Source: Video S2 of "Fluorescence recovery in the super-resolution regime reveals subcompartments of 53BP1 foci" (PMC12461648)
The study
The authors combine super-resolution structured illumination microscopy, lattice light-sheet microscopy and photobleaching recovery to examine the shape and protein exchange of nuclear foci of 53BP1, a DNA double-strand break repair protein.

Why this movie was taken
It is part of the basic characterisation of the cell line, before any photobleaching. The cells are hTERT-RPE1, a non-transformed human line, with EGFP inserted by CRISPR-Cas9 at the C-terminal end of the endogenous TP53BP1 gene. Green is 53BP1-EGFP, the only marker; there is no separate DNA or membrane marker. No drug treatment is mentioned for this movie. Lattice light-sheet imaging at 37°C, one frame every 10 min. Two different positions of the dish, labelled Scene 1 and Scene 2, appear to be shown one after the other, with the printed clock probably restarting; the first frame reads 0 min (Scene 1) and the last 100 min (Scene 2). A white arrow marks a mitotic cell; an orange arrow marks another place the authors point out. Scale bar 50 µm.

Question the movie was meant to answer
How is the 53BP1-EGFP signal distributed in cells over time, including in cells that divide?

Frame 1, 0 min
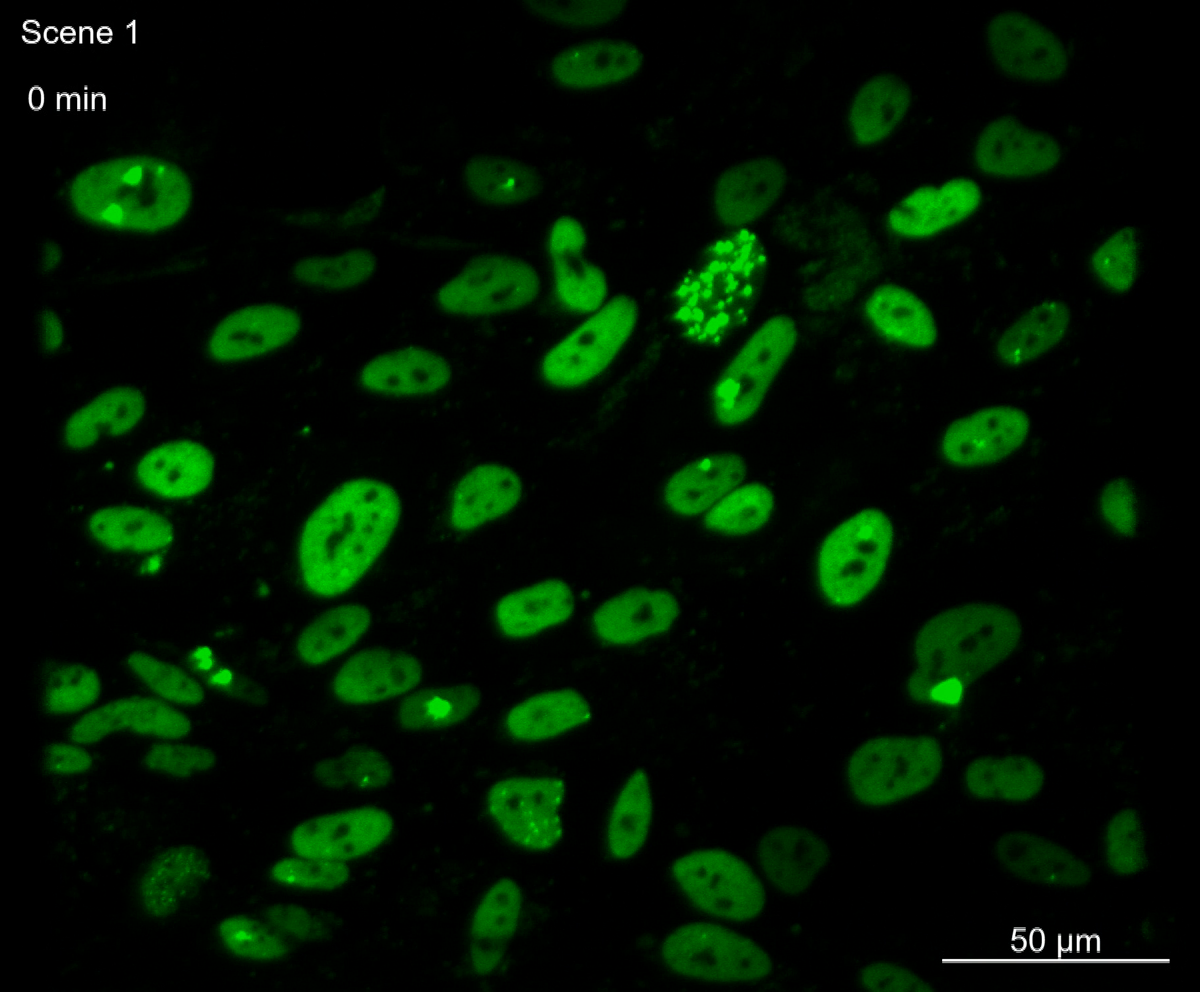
These RPE1 cells hold most of their 53BP1 in reserve, dispersed through the nucleoplasm and ready to be recruited to broken DNA. EGFP is fused to the endogenous protein, so brightness approximates each cell's own supply. Nearly every nucleus is filled with 53BP1, except for dark holes that are most likely nucleoli, and the cytoplasm is almost empty.

From other work, ATM signalling at a double-strand break leads RNF168 to ubiquitinate H2A. 53BP1 reads that mark together with H4K20me2, accumulates as a focus, and favours end joining by restraining resection. In mitosis, phosphorylation blocks this recruitment; after division, G1 cells often gather 53BP1 into large nuclear bodies around under-replicated DNA inherited from the previous cycle. The movie asks how the protein redistributes over time and through division.

With no drug treatment mentioned, the cells already differ. Many nuclei lack obvious foci, several carry one or two large compact accumulations, and a few have scattered small ones. These could be G1 bodies or persistent lesions; one frame cannot tell. One nucleus has concentrated its 53BP1 into dozens of foci with little left between them, probably reflecting extensive damage or a failing cell. Low in the field, another nucleus is finely granular throughout and shows no clear nucleoli, which could mean that its chromatin is condensing for mitosis. A faint, mottled patch beside the foci-packed nucleus is larger than most nuclei but irregular and granular; what kind of cell it is stays unclear.

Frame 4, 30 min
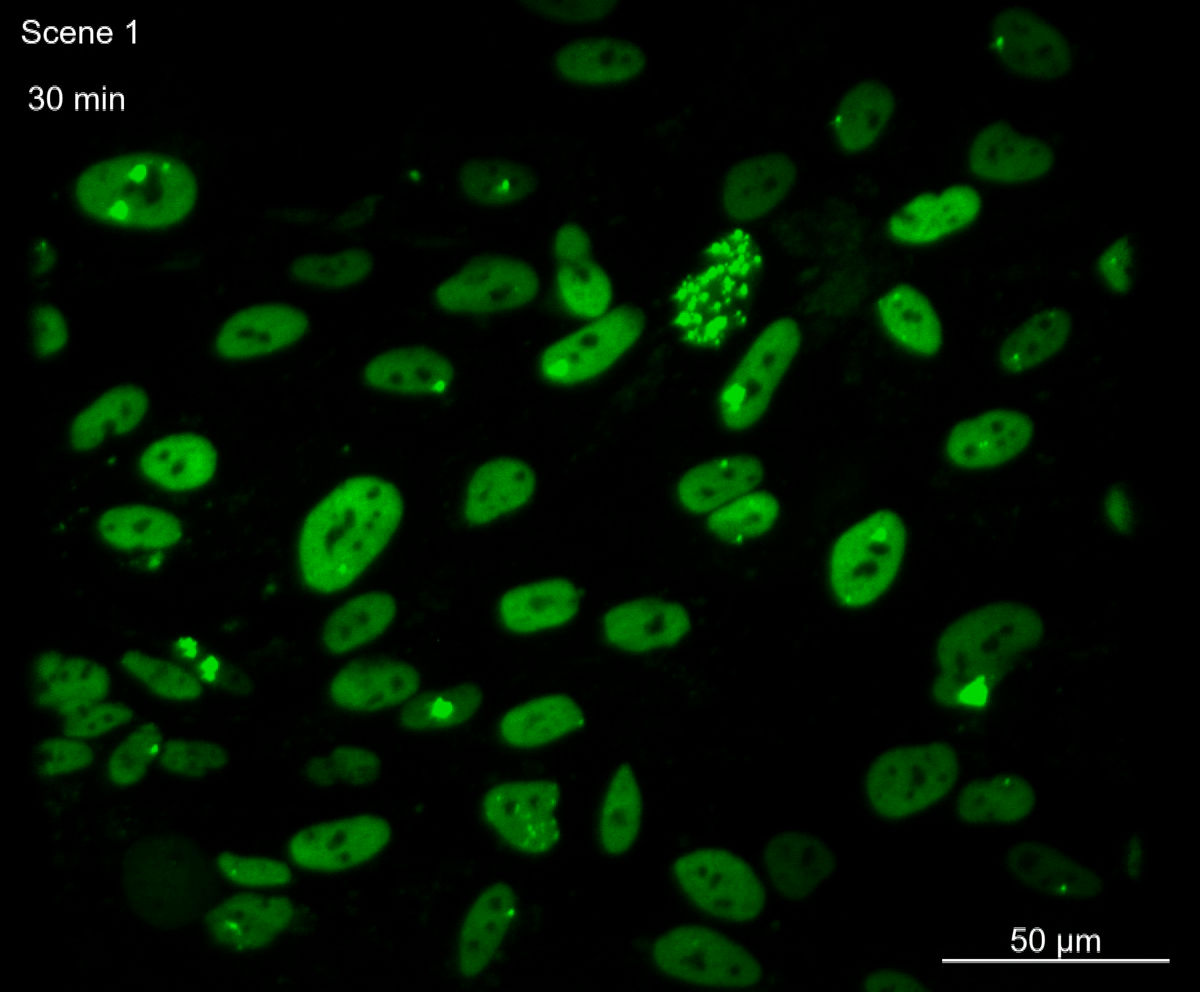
The granular cell low in the field has entered mitosis. At 0 min its 53BP1 was granular but still confined to a nucleus, consistent with prophase chromatin condensing. By 10 min most of it had spilled into a much larger, dimmer area, leaving a faint speckled arc at the cell centre; the arc was weaker at 20 min, and by 30 min the cell was an almost even, rounded disc. The nuclear envelope has probably broken down, diluting 53BP1 through the whole cell. Most of the summed signal remains over roughly twice the area, so the fading need not mean degradation. The short-lived arc could be 53BP1 on kinetochores, where it is known to peak in prophase and then leave in RPE1 cells (PMC10702821). No repair-like foci remain visible, as expected if mitotic phosphorylation blocks chromatin recruitment.

Interphase cells are turning foci over: several nuclei gained one within 10 to 30 min, while a lobed dim nucleus lost its spot. The large bodies and the nucleus packed with foci persist, suggesting slowly resolved lesions or stable compartments. One long curved nucleus became two, each keeping nuclear 53BP1 throughout, so these were probably overlapping neighbours. The faint mottled patch stays irregular and only fades, unlike the mitotic disc.

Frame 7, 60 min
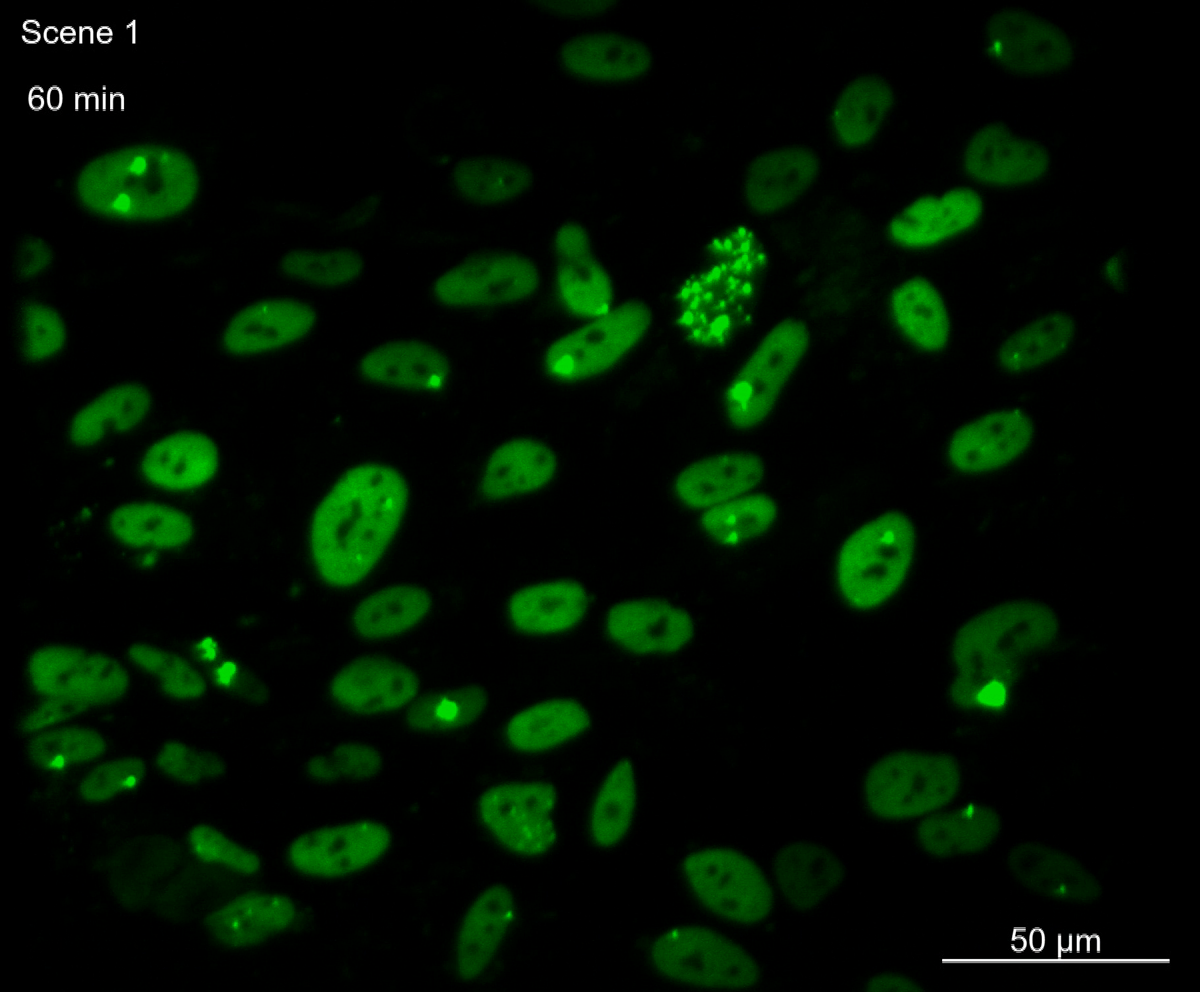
The marked mitotic cell, whose identity the authors' arrow confirms, has split in two. It stayed a smooth disc through 40 min, by 50 min it was two rounded lobes joined at a narrow waist, and by 60 min the lobes lie side by side with a cleft between them. This fits anaphase followed by cytokinesis, about 40 min after its nuclear 53BP1 was released. The lobes have slightly darker interiors, probably where condensed chromosomes exclude the protein. Neither has a bright nucleus or foci yet, so 53BP1 is still dispersed. Daughter nuclei would have to rebuild their envelopes and import 53BP1 before refilling, and recruitment to breaks should resume only as mitotic phosphorylation is removed, a step that in other work takes place in anaphase and telophase (PMC6751209).

Interphase foci keep changing independently. A small nucleus in the crowded cluster above the dividing cell gained a strong focus by 40 min and kept it, and its neighbour's focus enlarged. In the central touching pair, the lower nucleus enlarged its edge focus and gained a second by 50 min, while the upper nucleus gradually lost its own. A dim upper nucleus also lost its bright focus step by step from 40 min. In both losses the nucleoli stayed sharp, so release fits better than movement out of focus. The largest bodies and the foci-packed nucleus persist.

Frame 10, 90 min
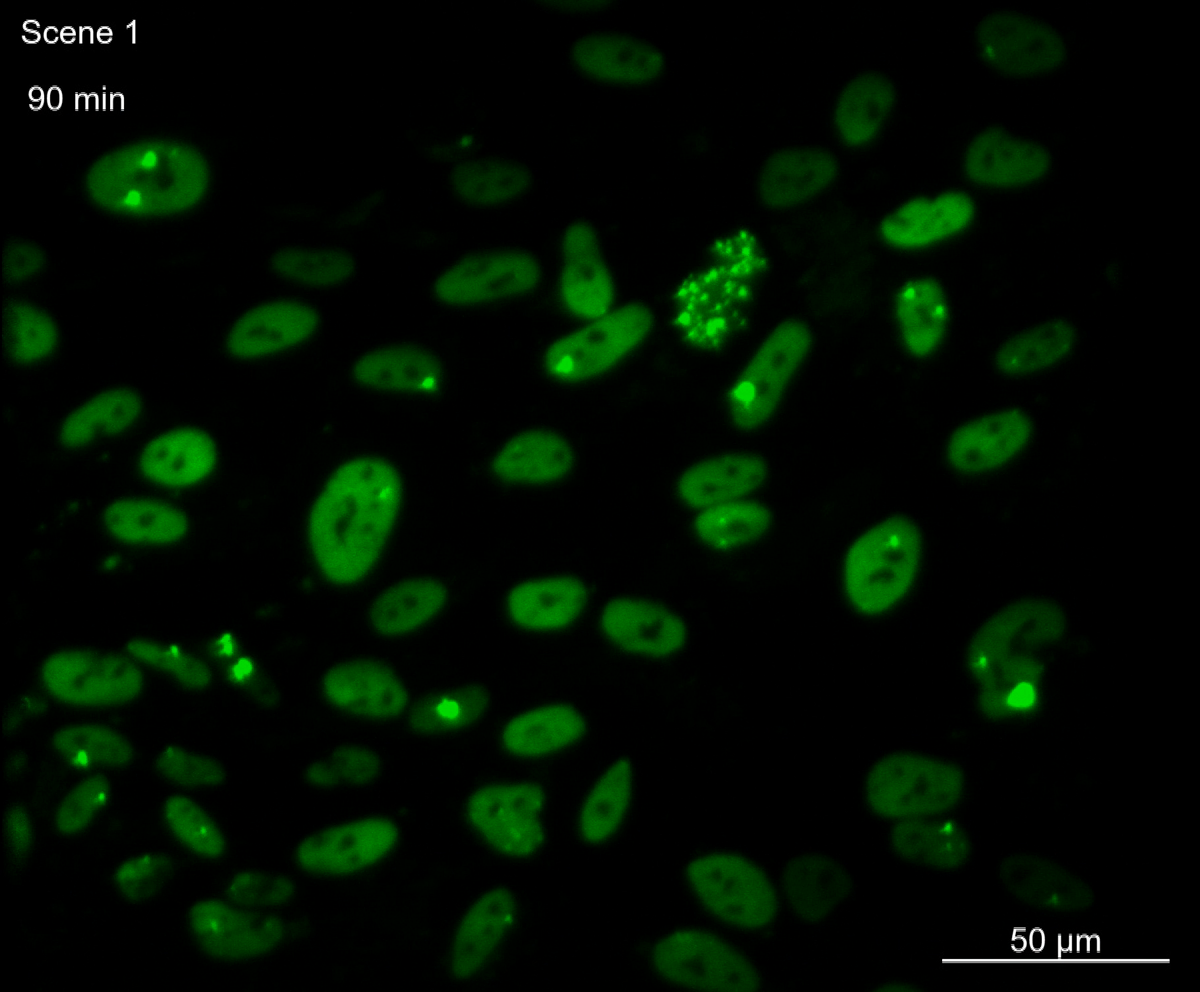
The dividing cell has finished mitosis and its two daughters are gathering 53BP1 back into nuclei, which supports the earlier reading of mitotic exit. At 70 min the dispersed protein turned granular in two neighbouring areas. By 80 min these had become two small, compact nuclei, one marked by the authors' orange arrow, and both persist at 90 min. Envelope resealing and nuclear import probably drive the refilling, though both daughters remain dimmer than most neighbours.

Their 53BP1 is already uneven, with small bright accumulations by 80 min. Loss of the mitotic phosphorylation that blocks recruitment could let it bind lesions inherited from the previous cycle, as known in G1 cells. Incompletely decondensed chromatin could also pattern the signal, so not every bright patch need be a repair focus.

Elsewhere, a previously uniform oval nucleus to the right of the foci-packed one gained two foci by 80 min and kept them, showing recruitment without a recent division. The largest bodies still persist.

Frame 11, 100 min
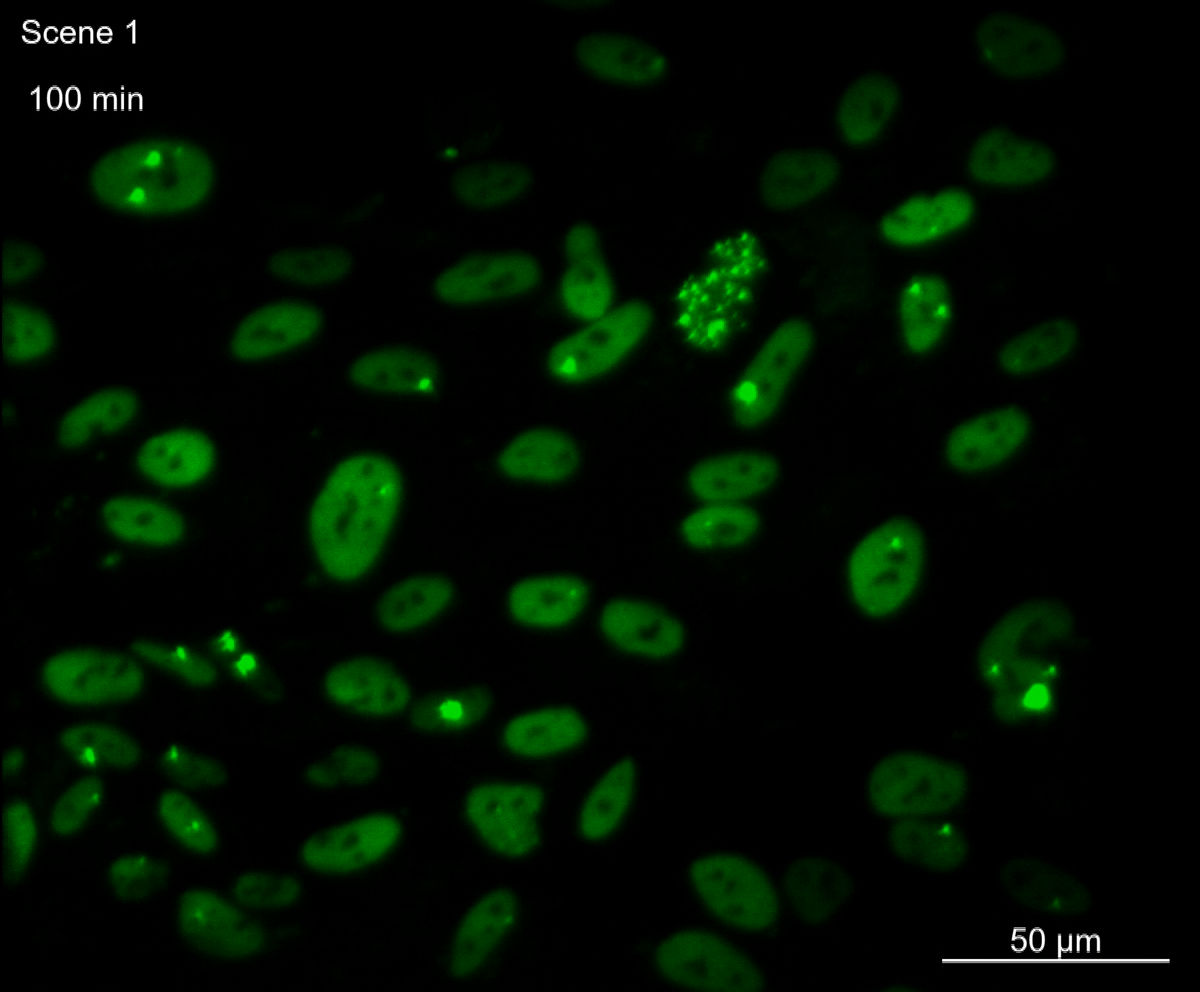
The daughters of the mitotic cell appear to be settling into interphase, and they do so unequally. The two small nuclei low in the crowded cluster remain dim. One has lost its bright patches and looks almost even, which suits continuing chromatin decondensation. Its sister keeps one small spot near the edge, about twice as bright as the surrounding nucleoplasm and visible since 80 min, so an early repair focus is plausible there. No large G1 body is evident in either nucleus yet.

Elsewhere, recruitment and release continue side by side. The curved nucleus with the largest body gains a further small focus, opposite the one that strengthened by 90 min. A dim nucleus in the crowded cluster, with only a hint of a spot at 90 min, now holds a strong one. The lower nucleus of the central pair has lost its older edge focus, and its younger, inner focus has dimmed. The edge focus had been weakening for several frames against its own nucleoplasm, so release is likely, although the nucleus has also shifted. All interphase nuclei have faded, by about a third since 0 min, probably from bleaching or focus, so dimming alone is not evidence of release.

The foci-packed nucleus keeps almost the same pattern of spots, suggesting that 53BP1 is held on largely immobile chromatin, although individual molecules may still exchange.

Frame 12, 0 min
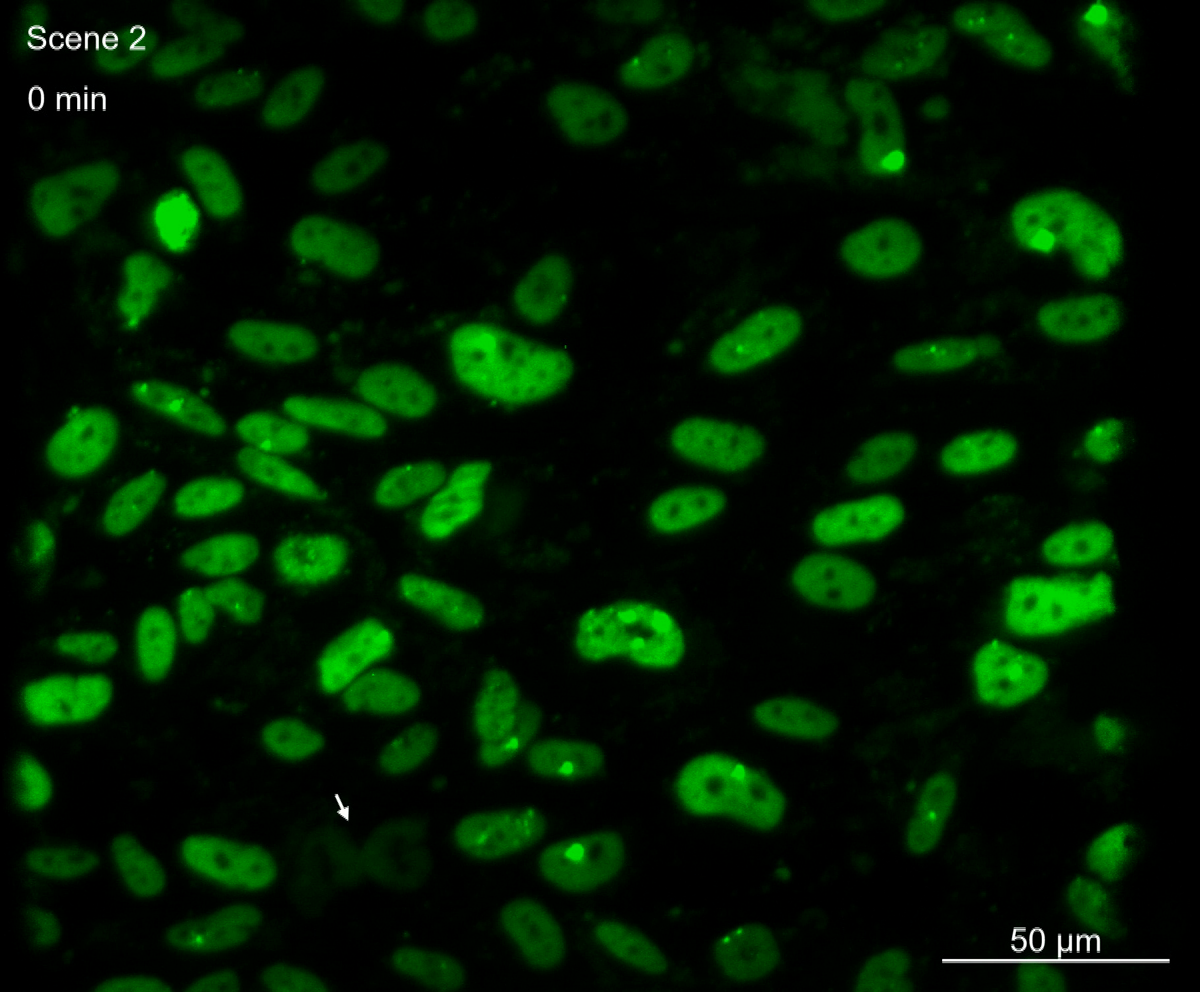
This is a different group of cells with the clock restarted, so none of these differences from the previous frame is a change over time. The arrowed cell is already late in division: its 53BP1 is very dim and spread through two lobes joined at a narrow waist, which fits late anaphase or telophase. Each lobe seems darker inside, probably because condensed chromosomes still exclude the protein, and neither shows foci. This is clearer than the lobed stage in Scene 1 and supports the view that 53BP1 stays dispersed until daughter nuclei re-form.

The interphase cells again hold nucleoplasmic 53BP1 with empty nucleoli, and a minority carry one or a few foci, so the pattern is general to this line. Several large, lobed nuclei are bright, perhaps polyploid. One small, intensely bright body may be a shrunken, dying cell. A finely granular nucleus in the left-hand cluster resembles the cell that entered mitosis in Scene 1, and may be in prophase.

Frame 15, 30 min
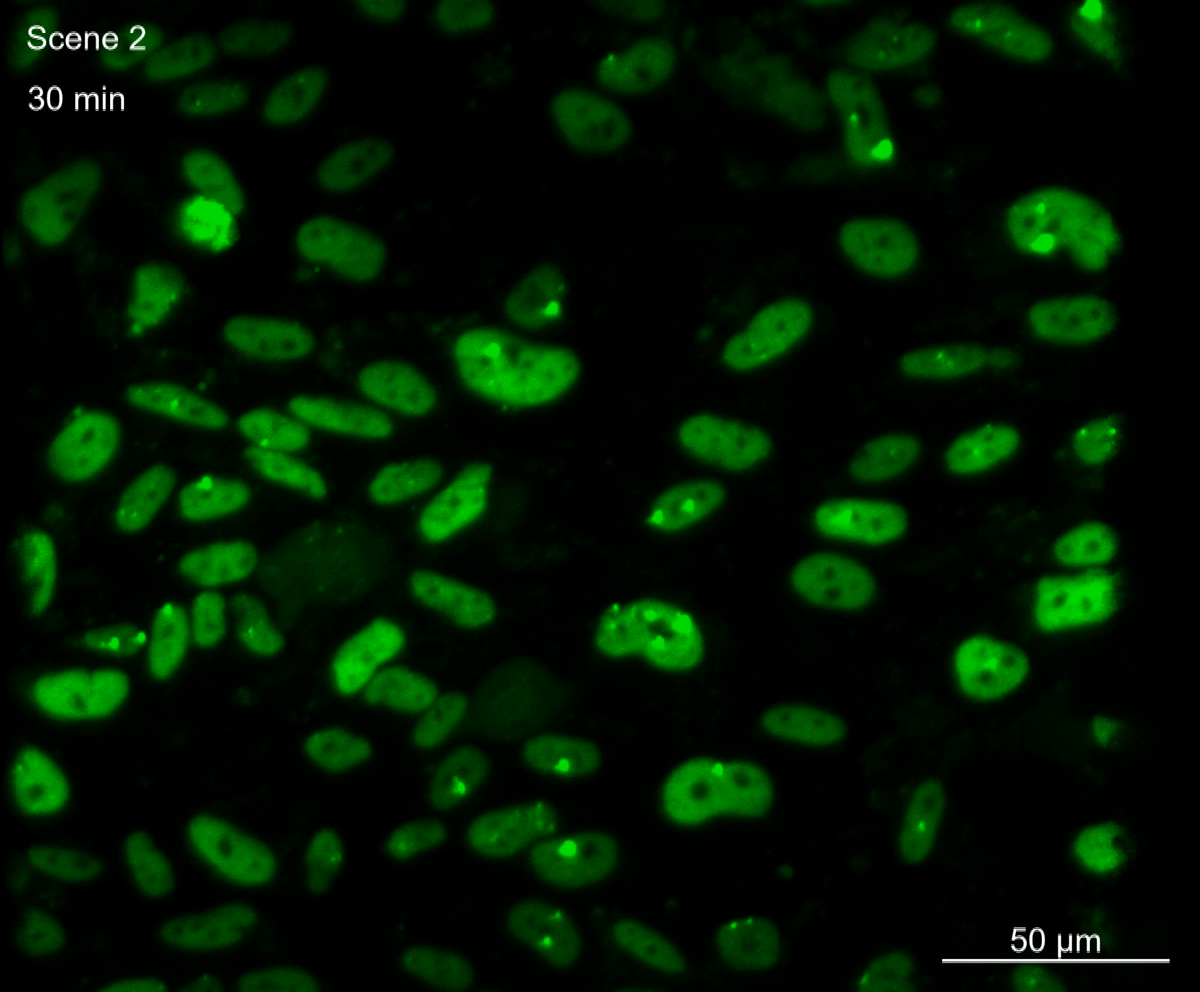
Two more cells enter mitosis here while the arrowed division finishes. The granular nucleus in the left-hand cluster, which I suggested was in prophase, released its 53BP1 through the whole cell by 10 min; a speckled central patch remained, weaker at 20 min and gone by 30 min. A mottled nucleus above the dividing cell followed at 20 min and left the same kind of patch. Both releases took one frame interval or less, so nuclear envelope breakdown and dilution fit better than gradual degradation. The transient central patch, also left by the Scene 1 cell, may be kinetochore-bound 53BP1, which peaks in prophase and then declines in other work (PMC10702821). The few bright dots that stay near the left cell's margin are different: similar granules already lay in the cytoplasm around its nucleus at 0 min, so they are probably cytoplasmic.

The original pair of lobes was pinched apart by 10 min and had become small, dim nuclei by 20 min, so import resumes quickly after division. Each shows small bright spots, possibly early G1 bodies or chromatin texture.

Several interphase nuclei gained foci; one in the dim nucleus above the large bean-shaped one and two in a central oval nucleus were strong by 10 min and persisted, as sustained recruitment would predict. The intensely bright body dimmed and became lumpy, which strengthens the dying-cell reading.

